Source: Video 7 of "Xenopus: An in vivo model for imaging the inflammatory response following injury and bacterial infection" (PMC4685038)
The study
The authors wound the fins or tails of living, anaesthetised transgenic Xenopus laevis larvae (tadpoles), with or without bacteria, and film and track fluorescent myeloid (innate immune) cells by confocal time-lapse.

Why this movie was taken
It belongs to the part of the study that follows single myeloid cells over time to compare the behaviour of different cell types. The larva is double transgenic: lurp1:GFP (green) labels most myeloid cells, and mpeg1:mCherry (red) labels the macrophage lineage. Green-only cells are called neutrophil-like (granulocytes); yellow (both markers) or red cells are called macrophage-like. The single panel shows fluorescence in the fin at the wound site about 24 h after wounding; the caption appears to place the wound site at the bottom of the video. Per the methods, frames are flattened projections of 10 confocal planes taken every 2 min. The type of wound, the total duration and the scale are not stated for this movie, and no clock or scale bar is visible in the frames supplied.

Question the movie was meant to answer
How do macrophage-like cells move near a day-old wound, and how do they behave towards other cells there?

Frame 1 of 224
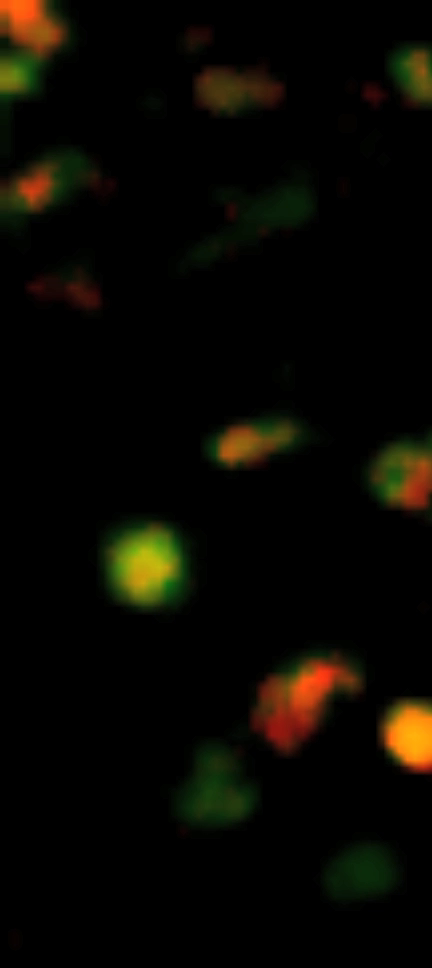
The tadpole fin, two thin epidermal sheets around a sparse matrix, is about a day into its response to a wound, and macrophage-lineage cells dominate the myeloid population here. In wounded larvae generally, damage signals draw in fast-crawling neutrophils and also macrophages, which probe tissue, engulf debris and spent cells, and help end inflammation. lurp1:GFP reports most myeloid cells and mpeg1:mCherry the macrophage lineage, so cells carrying both, or mainly mCherry, are read as macrophage-like, and GFP-only cells as neutrophil-like. The movie asks how the macrophage-like cells move and what they do when they meet others.

Most cells here express both reporters in differing proportions, and their shapes suggest different activities. One double-positive cell is compact and round, as is another at the field's edge, so both are probably resting or weakly attached. Nearby, an mCherry-rich cell is lobed and drawn out into a bent extension, as expected of a cell crawling or probing. Its patchy mCherry could reflect vesicles or engulfed material, but this is a guess. The two cells nearest the presumed wound show dim GFP and little or no mCherry, so they are candidate neutrophil-like cells. The cells are mostly separate, and a single frame cannot show direction, speed or contact behaviour.

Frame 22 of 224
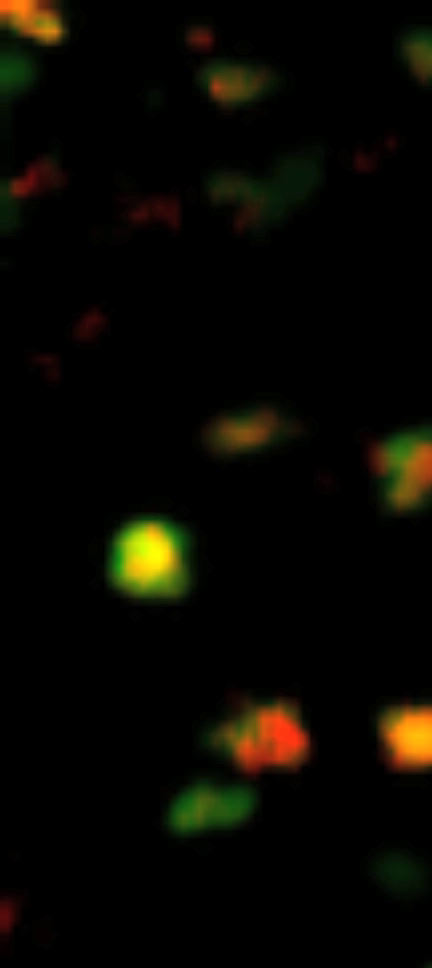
The macrophage-like cells are mostly remodelling in place, not migrating: over about 28 minutes (2 minutes per new image, since one movie frame in three repeats the one before), shape changes far exceed net travel. The mCherry-rich macrophage pulls in its bent extension, becomes compact, briefly puts out a thin process on the side away from the wound, then spreads a ragged GFP-bearing edge sideways. It ends about half a cell length from where it began. Repeated protrusion and withdrawal without lasting polarity suggests actin-driven local sampling, with no strong gradient steering it.

Its GFP-dominant neighbour changes from lobed to elongated and the two come close, perhaps touching, but neither engulfs the other. That neighbour shows weak mCherry patches that shift within it, so calling it neutrophil-like is less secure; low macrophage-reporter expression or ingested material could explain them.

The round double-positive cell and the slender cell beyond it hold position, consistent with resting or anchored cells. Farther from the wound, a branching cell extends and retracts arms, so activity differs from cell to cell.

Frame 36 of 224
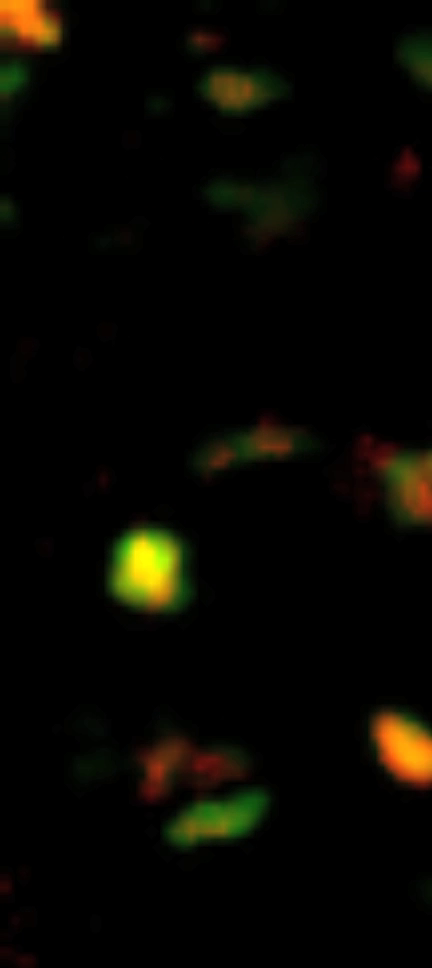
The mCherry-rich macrophage switches from local probing to spreading and crawling. For about the first 16 minutes (2 minutes per new image) it stays compact, reshaping and tapering toward its GFP-dominant neighbour until the two seem to touch, though a flattened projection cannot separate contact from overlap. A faint GFP patch then appears ahead of it, possibly its thin leading edge or another cell. Within the last 2 minutes or so the macrophage dims, thins into two lobes and shifts by more than half a cell length into that space, alongside the neighbour and roughly parallel to the presumed wound. Dimming with spreading suggests flattening, which puts less fluorophore in each pixel, or partial exit from the imaged depth, rather than reporter loss. The neighbour remains in place and intact, so the encounter looks like brushing past, not engulfment.

Other macrophage-like cells also change shape: the rounded one at the field's edge elongates, the slender cell lengthens and thins, and the cell beside it extends a ragged, mCherry-rich protrusion toward it. The bright round cell stays put.

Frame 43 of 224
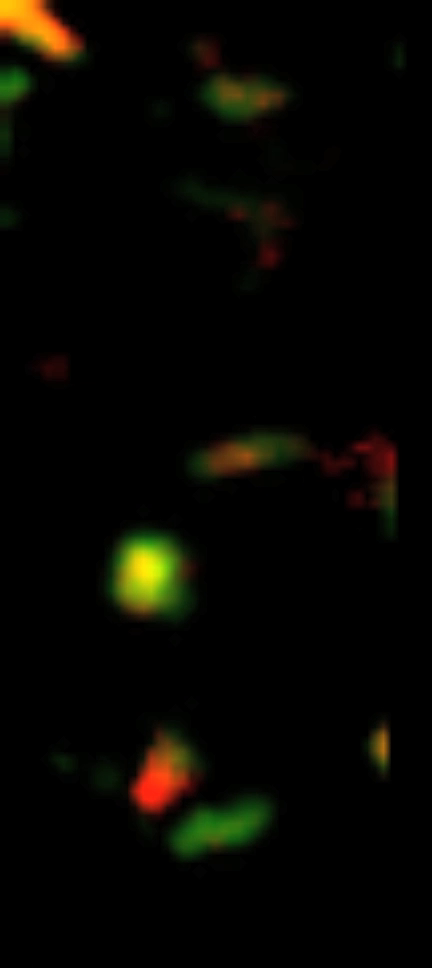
The mCherry-rich macrophage completes its step and rounds up at the new site. Within about 2 minutes its two dim lobes gather into one compact, bright body with a short taper pointing away from the presumed wound, nearly a cell length from where it had been probing, and for the next 8 minutes or so (2 minutes per new image) it only reshapes there. It does not return, so the spread state was the middle of a real displacement: the front flattens ahead, then the rest of the cell is drawn in, probably by actomyosin contraction. The mCherry returns far too fast for new protein synthesis, supporting flattening or a depth change as the cause of the earlier dimming. The GFP-dominant neighbour remains intact beside it, still with no sign of engulfment.

Contact elsewhere is also brief and exploratory: the ragged mCherry-rich protrusion reaches the slender cell, draws back, then nearly bridges the gap again. The branching cell thins and sends an arm toward the wound, while the round cell stays put. The bright cell at the field margin is cut off by the shifting image border, so its apparent disappearance is not migration or death.

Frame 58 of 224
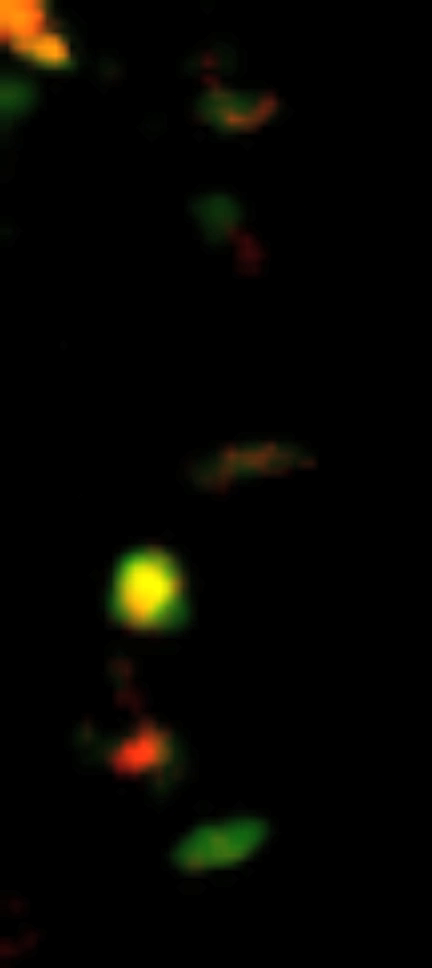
The mCherry-rich macrophage now makes a real, short move away from the presumed wound and separates from its GFP-dominant neighbour. Over about 14 minutes (2 minutes per new image) it stretches away from the wound, sends a thin GFP-bearing arm to one side, replaces it with one on the other side, then curls into two lobes. Within about 4 minutes its wound-side lobe is drawn in, leaving a compact body roughly half a cell length farther on, beyond the field's slight opposite drift. Actin-driven extension followed by rear contraction would explain this order, and the alternating arms look like direction sampling. A faint mCherry process then points toward the round cell without clear contact. The neighbour remains intact, so the encounter ended without engulfment.

Farther from the wound, the branching cell draws its slender GFP arm into a compact body, its mCherry patch staying to one side. The slender cell dims and becomes patchy; its ragged partner is lost to the shifting image border, so their contact cannot be followed.

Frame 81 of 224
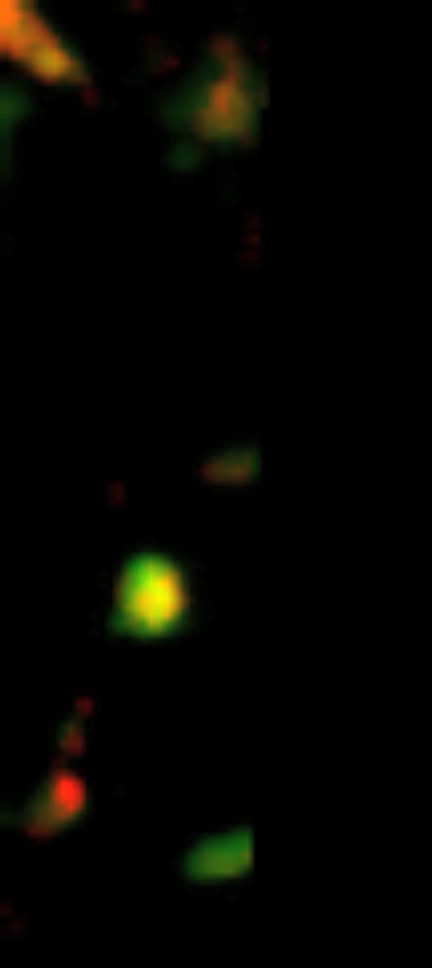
The mCherry-rich macrophage now makes another clear relocation, about a cell length sideways and slightly toward the presumed wound, so its earlier move away did not begin a steady departure. It first withdraws the faint arm that pointed toward the round cell and becomes compact, then elongates with a GFP-bearing taper toward the wound. Most of the travel follows within about 4 to 6 minutes (2 minutes per new image). It then slows, spreads a dim lobe farther from its GFP-dominant neighbour and shows a thin, beaded process on the side away from the wound, either a retracting tail or a new probe. Pausing, repolarizing and stepping fits actin-driven searching with rear contraction. The neighbour stays in place.

Farther from the wound, the branching cell sends a GFP arm woundward, then fades to mCherry specks, probably by thinning or leaving the imaged depth. The compact cell beyond it abruptly spreads into a broad, ragged form, although joining by another cell's process is possible. The slender cell and GFP-dominant neighbour appear shorter because the image border cuts them off.

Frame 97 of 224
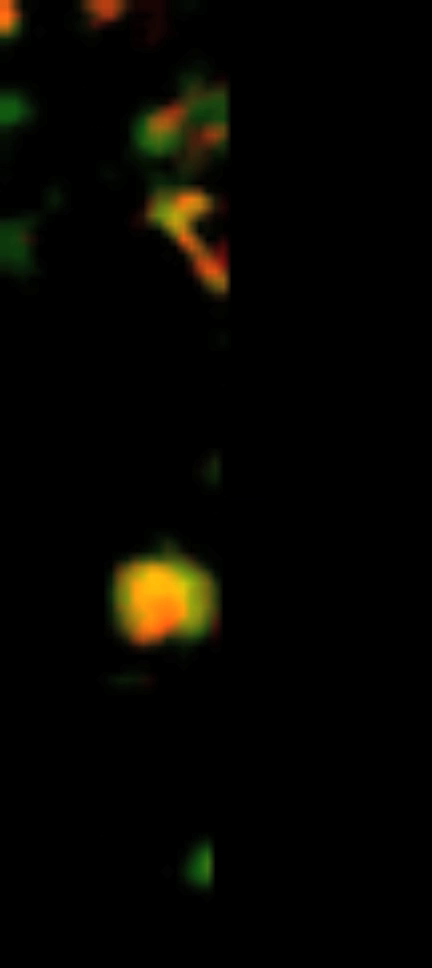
The mCherry-rich macrophage makes its fastest move yet, leaving the presumed wound side and running straight into the round double-positive cell. Within about 2 minutes (2 minutes per new image) it stretches into a narrow, beaded strand whose front reaches the round cell while its rear is still at the old site, so the thin process seen earlier was probably a leading probe rather than a tail. Within 2 minutes more the rear has followed across roughly two cell diameters, and over the next 8 minutes or so the two become one compact, larger body that persists. That body holds at least as much GFP and mCherry as the two cells did separately, so both are still there. mCherry-rich material stays mainly on the wound side, with GFP patchy around the rim.

Unlike the earlier brush-past, this contact lasts. Actin-driven wrapping, engulfment of one cell by the other, fusion or tight stacking could all explain it; the flattened projection cannot separate them. A faint GFP process later appears woundward, so the pair remains active.

Farther from the wound, another double-positive cell enters across the field border, moves away from the wound and forks close to the ragged macrophage.

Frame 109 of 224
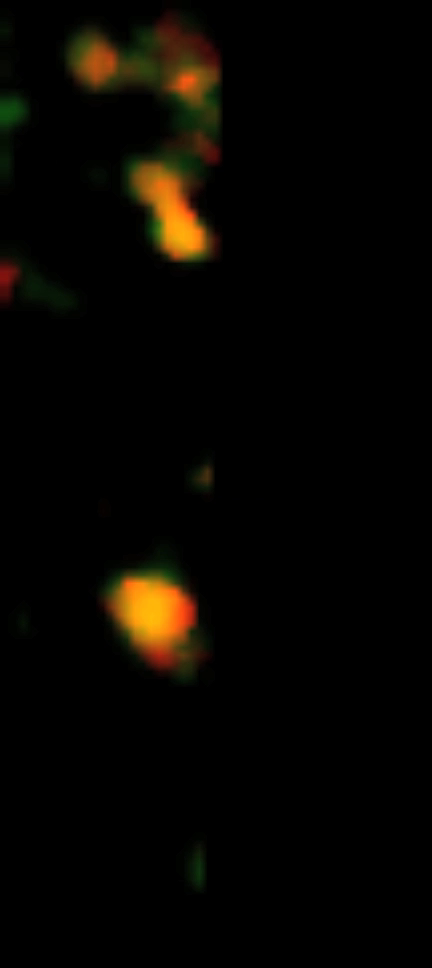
The macrophage and the round cell it ran into stay together for another 16 minutes or so (2 minutes per new image), so this is a sustained association, unlike the earlier brush-past. The joint body briefly points an mCherry-tipped protrusion sideways, withdraws it within a few minutes, and tightens into a smaller profile: a round GFP-rich core, about the size of the original round cell, inside a wider mCherry outline. Over the same interval its total GFP falls by more than a quarter while mCherry falls by about a tenth, and macrophages elsewhere keep their balance of reporters, so the loss belongs to this pair. That fits a macrophage wrapping or engulfing the round cell, but close stacking in depth would look much the same in a projection, and no enclosing boundary is resolved. A small, ragged mCherry and GFP process finally emerges toward the presumed wound, so at least one partner remains motile.

Farther from the wound, the forked macrophage loses its fork, briefly appears bridged to the ragged macrophage, rounds up, then stretches an arm away from the wound and ends two-lobed. This contact is still exploratory. Another double-positive cell moves in from the far edge and ends beside the ragged group, joined by a faint strand, so macrophage-like cells are clustering there at least temporarily.

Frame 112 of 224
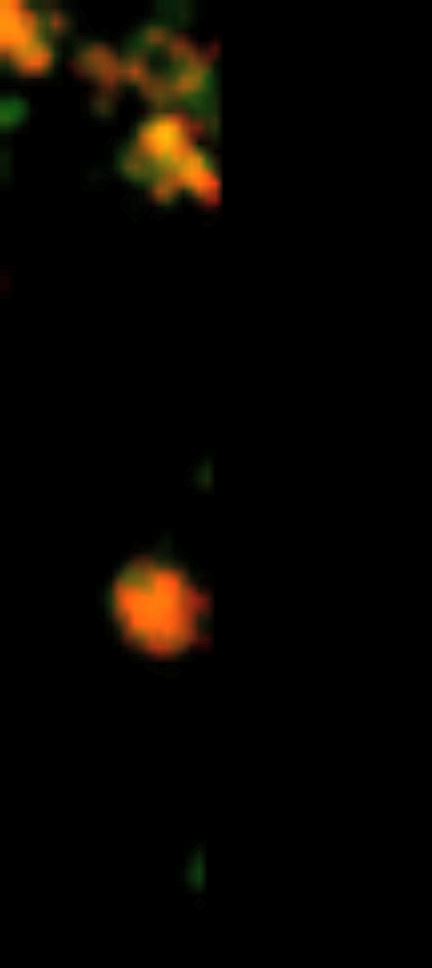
The round cell's GFP is now disappearing inside the joint body. Over about 4 minutes (2 minutes per new image), the round core loses about a third of its peak GFP, mostly in the last 2, while total mCherry stays the same, so the strongly double-positive centre becomes mCherry-weighted with GFP clearest at the rim. Macrophages farther from the wound keep their balance, so bleaching does not explain it, and moving the round cell in depth should have taken its mCherry along with its GFP. Engulfment followed by acidification is the simplest explanation: GFP is quenched in acidic phagosomes while mCherry resists acid and lysosomal proteases [PMC11024195]. It remains an inference, because no compartment is resolved and mCherry is close to display saturation. Meanwhile the body first lengthens its ragged process toward the presumed wound, then pulls it in within about 2 minutes and rounds up.

Farther from the wound, the two-lobed macrophage stretches into a beaded strand pointing away from the wound, then draws in its wound-side end and bunches beside the ragged group, as expected of front extension followed by rear contraction. It immediately spreads new lobes, two facing the wound. The previous arrival broadens its link with the ragged macrophage, whose outline then encloses a dark gap, perhaps a vacuole or encircling processes. A bright double-positive cell enters nearby, probably the one that sat at the far corner for most of the movie so far. The GFP-dominant cell nearest the wound stays put, reduced to a sliver by the image border.

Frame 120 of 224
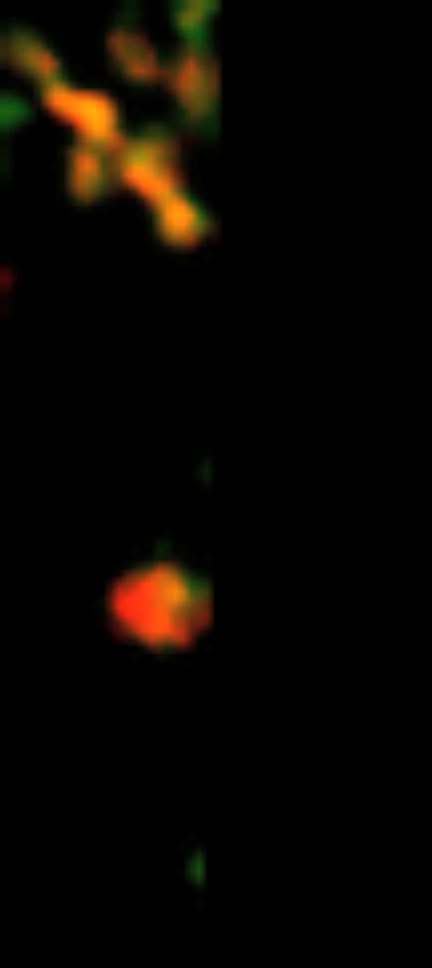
The newly arrived double-positive macrophage crawls in the direction of the wound until its front meets the two-lobed macrophage. Over about 8 minutes (2 minutes per new image) it stretches into a thick strand, closes the gap and seems to touch about 2 minutes before the end, its trailing part dimming. The two-lobed cell meanwhile swings an arm sideways, replaces it within about 2 minutes with a GFP-rich arm toward the wound, and then fills that arm with brighter double-positive cell body. This suggests actin-driven extension followed by cytoplasmic flow. A lobe appears abruptly beside the contact, but its owner is unclear.

The ragged macrophage's dark gap closes, then separate bodies appear, so the gap was more likely space between cells or processes than a vacuole.

The joint body extends and withdraws a faint GFP process while mCherry-rich and mixed regions sort to opposite sides. Its GFP falls by another fifth with little change in mCherry, and its GFP-to-mCherry ratio is now that of the macrophage alone before they met, so most of the GFP brought by the round cell has gone. Fusion should mix soluble reporters and dilute GFP without removing it, so fusion is disfavoured; engulfment fits better, with stacking not excluded.

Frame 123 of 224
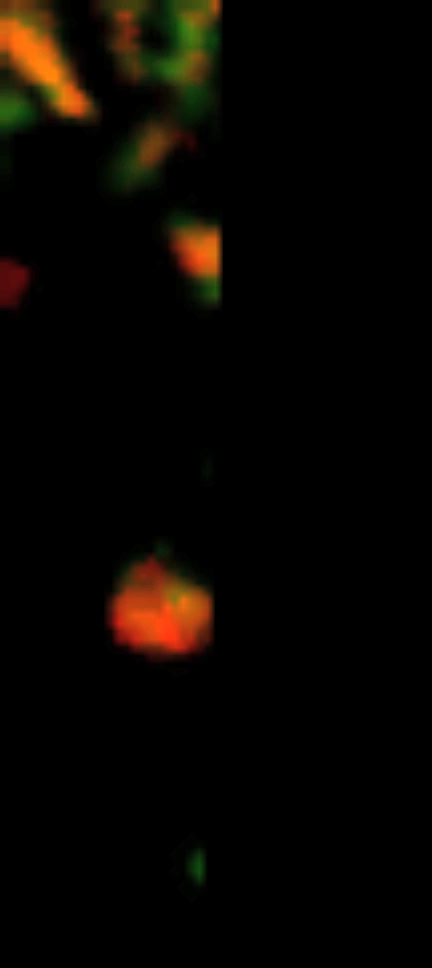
The meeting of the two double-positive macrophages ends with both intact and moving apart. Within about 2 minutes (2 minutes per new image), the two-lobed cell pulls free and gathers into a compact body farther toward the presumed wound. The newcomer bends into a blunt foot that takes in the previously unassigned lobe, so that lobe was probably its own. Over the next 2 minutes or so it retracts by roughly a cell length, while the other cell moves on with a GFP-bearing tip facing the wound until the field border cuts it off. Front collapse after touch resembles the contact repulsion of fly macrophages, where colliding cells retract their fronts together and then move apart [PMC4398973], but one encounter cannot establish it.

A thin process from the ragged group reaches toward the newcomer's foot; the dim, elongated fragment later seen there could be that process or material left behind. The group again encircles a gap, supporting shifting arms over a vacuole. An mCherry-only, macrophage-like cell that has flickered at the field's edge shows more of itself.

The joint body stays together, its mCherry-rich region spreading along the wound side without resolving engulfment from stacking.

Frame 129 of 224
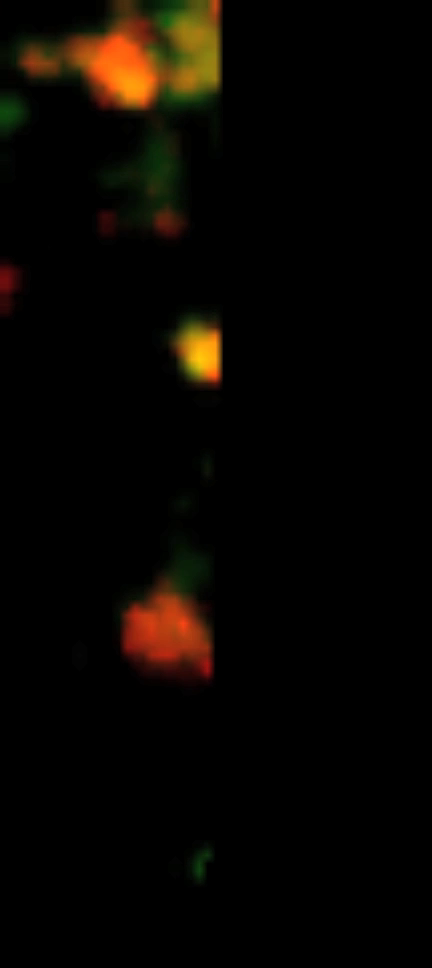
The newcomer macrophage, having pulled back from its last encounter, repolarizes and crawls sideways into the ragged group. Within about 2 minutes (at 2 minutes per frame) it sends a strand to the group; over the next 4 minutes its double-positive body shifts into that strand, leaving a beaded tail that shortens. This order fits actin-driven extension, then contraction pushing the body forward. It ends against its new neighbour, both apparently intact, so any repulsion after the earlier contact did not prevent another one.

The dim fragment sends a long, thin GFP process woundward, withdraws it, then branches with mCherry-rich tips. Such activity makes it part of a living, thinly spread cell, rather than material left behind.

A bright double-positive cell returns at the field border nearer the wound, probably the departed two-lobed macrophage rounding up after another step.

The joint body stretches obliquely, draws in and becomes more uniformly mCherry-weighted, with a faint GFP process away from the wound. Reporter quenching after engulfment or rearrangement in depth remain possible.

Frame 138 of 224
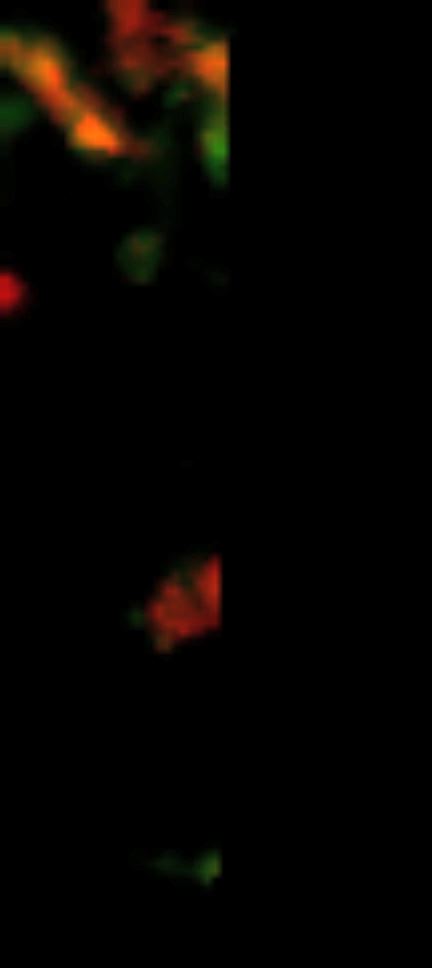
The ragged group comes apart as dynamically as it formed. Over about 6 minutes (2 minutes per new image), its large double-positive body stretches sideways and then divides into a smaller part, left beside the GFP-rich cell, and a bright macrophage moving back the way the newcomer had come. The simplest reading is that the newcomer pulls out of an overlap with a resident cell, though cell division or a broken bridge cannot be excluded. The bright macrophage rounds up briefly, then repolarizes into a long strand aimed obliquely toward the presumed wound, as an mCherry-rich cell enters behind it. These contacts look exploratory, not stable clustering.

The joint body sends out a mixed GFP and mCherry process sideways, withdraws most of it while elongating along the wound axis, then becomes compact and finally spreads thinly against the field border, which now cuts off part of it. Its mCherry drops by nearly half within minutes, so border loss, thickness or depth, not digestion, probably drives that swing. Its GFP share keeps falling, which still favours engulfment without proving it.

The double-positive cell nearer the wound flattens and leaves across the field border. At the most wound-proximal position, the GFP-dominant cell that was the macrophage's first neighbour, still mostly hidden by the border, extends a thin process.

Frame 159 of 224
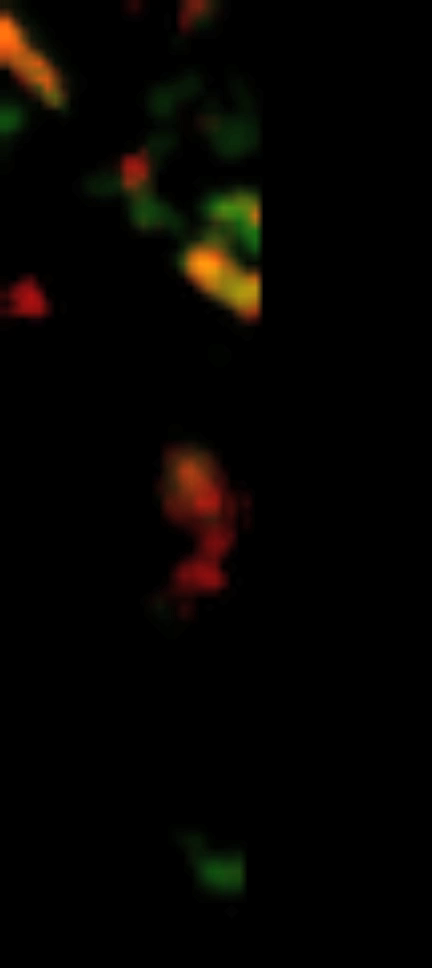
The joint body becomes mobile again and moves away from the presumed wound. For about 20 minutes (2 minutes per new image) it mostly reshapes in place, then a thin, faint GFP process reaches away from the wound. Over the next 6 minutes or so a rounded, double-positive mass occupies that territory, trailing mCherry-rich lobes through a narrow neck. Front extension, body flow and rear contraction would explain this order. The narrowing could also mean the two partners are separating, but they remain connected.

Farther from the wound, the bright macrophage's woundward push reverses within about 8 minutes; it bunches near the border, then stretches woundward again. Where its tip had been, a GFP-bearing cell carries a discrete mCherry patch as it elongates and branches. Such confinement could be engulfed material or an overlapping macrophage. A bright double-positive macrophage crosses the field border on the other side and ends against a GFP-rich cell.

The wound-proximal GFP-dominant cell retracts its process and later probes briefly again without travelling; part of its rounding up is the border moving back to show more of it.

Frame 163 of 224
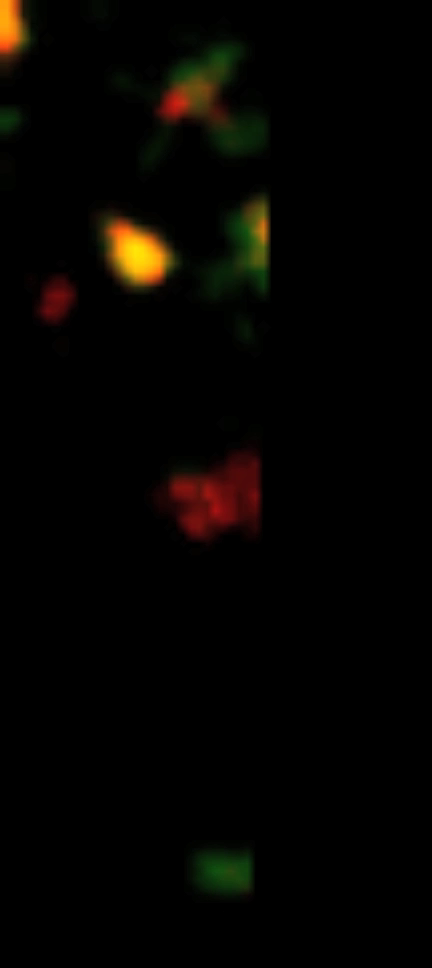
The bright double-positive macrophage detaches from its GFP-rich neighbour and moves about a cell length sideways. Within about 2 minutes (at 2 minutes per frame) it casts out a thin, beaded strand. Over the next 4 minutes its cell body fills that territory, trailing a GFP process that is then lost or drawn in, and it ends as a compact teardrop. Actin-driven extension followed by rear contraction fits this order, and both cells remain intact, so the contact was again temporary.

The joint body pulls in its trailing wound-side lobes within about 2 minutes, which weakens the idea that its neck marked the partners separating. It then spreads sideways as a dim, granular, mCherry-dominated sheet, probably by flattening; engulfment remains unresolved.

Farther from the wound, the GFP-bearing cell withdraws its woundward arm and bunches up, its mCherry patch moving with it. That favours cargo or an unevenly labelled cell over chance overlap. The wound-proximal GFP-only cell retracts its probe and stays put.

